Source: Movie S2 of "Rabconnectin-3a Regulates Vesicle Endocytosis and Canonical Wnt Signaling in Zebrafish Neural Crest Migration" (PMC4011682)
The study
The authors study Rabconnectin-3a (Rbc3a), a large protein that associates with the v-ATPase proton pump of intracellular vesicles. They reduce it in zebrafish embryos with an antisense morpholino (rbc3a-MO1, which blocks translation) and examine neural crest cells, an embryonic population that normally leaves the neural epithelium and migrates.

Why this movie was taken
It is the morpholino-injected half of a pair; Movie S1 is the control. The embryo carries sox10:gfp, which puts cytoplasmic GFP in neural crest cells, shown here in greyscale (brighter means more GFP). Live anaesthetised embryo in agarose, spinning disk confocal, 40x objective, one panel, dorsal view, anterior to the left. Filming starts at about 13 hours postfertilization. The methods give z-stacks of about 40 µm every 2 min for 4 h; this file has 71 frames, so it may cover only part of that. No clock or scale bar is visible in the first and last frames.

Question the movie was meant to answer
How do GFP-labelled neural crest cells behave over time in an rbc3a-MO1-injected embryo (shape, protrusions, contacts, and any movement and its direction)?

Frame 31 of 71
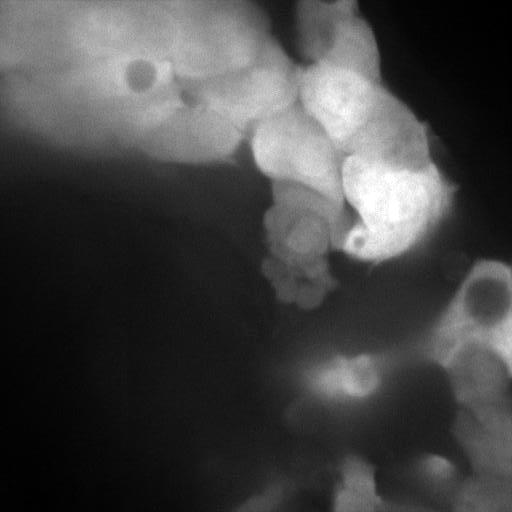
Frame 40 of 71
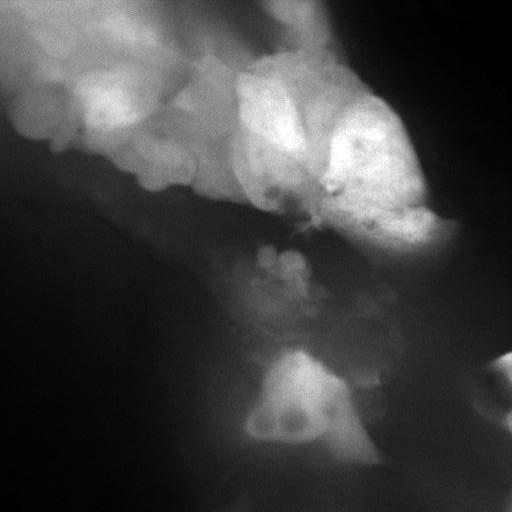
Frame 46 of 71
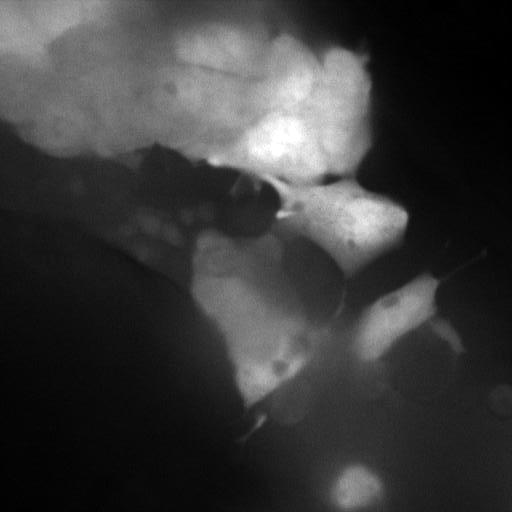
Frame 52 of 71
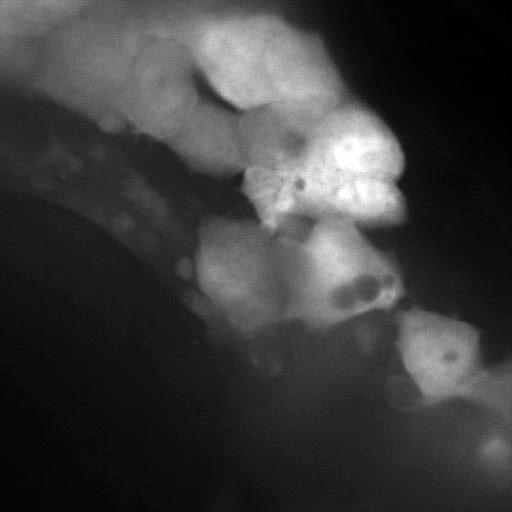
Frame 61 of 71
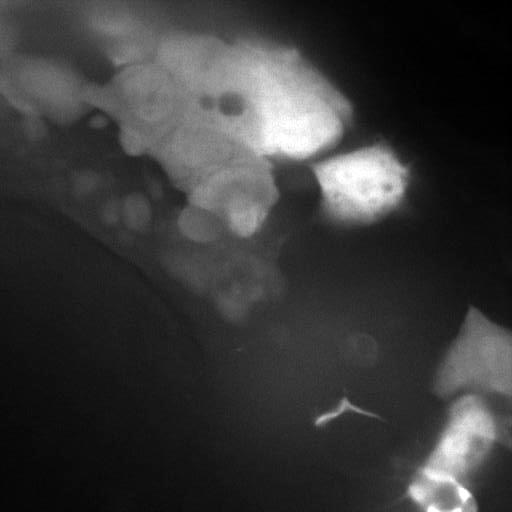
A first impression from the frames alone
One morphant crest cell appears to cross the gap to the larger group, against my summary of no sustained migration. Seen: the clustered GFP-excluding spaces label one cell. They lie well inside the gap at frames 40-46, closer to the larger group at 51-53, and directly beneath its bright edge at 55. The shift is more than one cell length, while the larger group and dark-tissue edge change position far less. It continues over many frames. My notes tracked this cell's shape but not its position. Inference: a crest cell with reduced Rbc3a can translocate, but toward other crest cells, as if by attraction or adhesive pulling rather than dispersal. Identity is least secure at 47-51, where the triangular mass resolves into two overlapping cells.

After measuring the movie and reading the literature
Stray crest cell ends beside the midline group
In one zebrafish embryo with reduced Rabconnectin-3a, one neural crest cell lying between two crest groups appears to shift by nearly two cell widths in half an hour and ends against the group nearer the midline, while the cell next to it goes the other way.

What could not be shown comes first. One morphant movie exists, without z-stacks. Of two tracked cells in the gap, one ends at the larger group and one moves away from it. The identity of the first across frames 46-50 rests on the eye: automatic tracking lost it there forwards and backwards at every template size tried.

Neural crest cells normally leave the dorsal midline. In embryos with reduced Rabconnectin-3a many stay in a clump. The first reader saw a vacuole-bearing cell cross from a gap to the larger clump.

If it is one cell, its vacuole cluster shifts 196 px between frames 40 and 55, about 1.7 cell widths, with a net-to-path ratio of 0.70. The dark-tissue edge stays within about 18 px, so stage drift is not the cause. Other measurements narrow the claim. The larger group moves 66 px while the cell moves 154 px. Relative to a faint ring nearby, the cell moves mostly rightward, so much of its upward shift is shared with tissue. Its distance to a landmark in the group falls from 184 to 109 px by frame 48 and then stops falling, and its neighbour's path is straighter, 0.79 against 0.65 in the same frames. Even so, the cell body touches the group by frames 52-53, and a cell with three vacuoles is at the group's tip near the end.

The gap was not empty: a grey GFP-positive cell sat in it and strands crossed it. The authors' labels make the net path medial. The cell loses its lower-left tip at frames 49-50, which suggests crawling. Whether it was attracted, pulled, repelled by its neighbour or wandering is untested. The paper's lower ncad and ecad make simple excess adhesion awkward, though cdh11 is briefly raised. The control has no such gap.

The paper already covers most of this. Morphant cells are called motile but undirected and mutually adherent, and Figure S5 J-K shows this very cell, uncoloured, at about frames 42 and 52. The nearest other work reports crest cells returning to their stream and single cells moving to clusters through C3a.

What is left is one plausible, untracked example of known crest cohesion in a new setting. That midline clumps recapture outlying cells remains possible, but one joining event against one departing cell, in a single plane, cannot support it.

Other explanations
1) Undirected motility ending where crest is densest: 0.2. For: bent path, the neighbour's opposite course, paper persistence 0.38 in morphants. Against: net/path 0.70 over 40-55, but that window is far shorter than the paper's 2 h trajectories.
2) Two different vacuolated cells before and after 46-50: 0.15. For: blur, overlap with the grey cell, every automatic track fails there. Against: similar vacuole sets and small steps by eye.
3) Tissue movement or focal change: 0.15. For: ring and group also move up; vacuoles go from blurred to sharp between 47 and 54. Against: dark edge nearly fixed; rightward shift of 71 px remains relative to the ring.
4) Contact repulsion between the two gap cells, each ending beside its nearest group: possible trigger, not separable from the main account. For: separation 66-75 px at 49-51, 144 px at 53. Against: one pair, one event.

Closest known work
PMC3272547 (opened in passages; nearest): crest cells that leave a stream return in vivo, and single cells near a cluster move towards it through C3a/C3aR. Same: a separate crest cell joins crest. Left as new: only one possible example in an Rbc3a morphant, towards a midline aggregate; mechanism untested.
PMC4011682 (opened in passages; source): same movie, same cell visible in S5 J-K, motile and mutually adherent cells reported. Differs: this cell is not tracked.
PMC4552721 (opened in passages): premigratory or E-cadherin-expressing crest stays together after contact. Differs: ecad is reduced here.
PMC3877381, PMC5536867 (not opened, abstract openings only): contact inhibition and cadherins in crest.

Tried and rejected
Stage drift as the whole cause: rejected by the dark edge.
Repeated frames: none found.
Automatic identity test, forward and backward with three template sizes: failed across 46-50, reported as a failure. Templates also lose the neighbour cell, so the method is weak on these deforming cells rather than proof of two cells.
Unusual persistence: not supported (0.65 against 0.79 for the neighbour).
Whole-field flow recovers a known 8 px shift but is too mixed for one cell.
Micrometres: no scale. Origin in the smaller group at 29-37: blurs out.

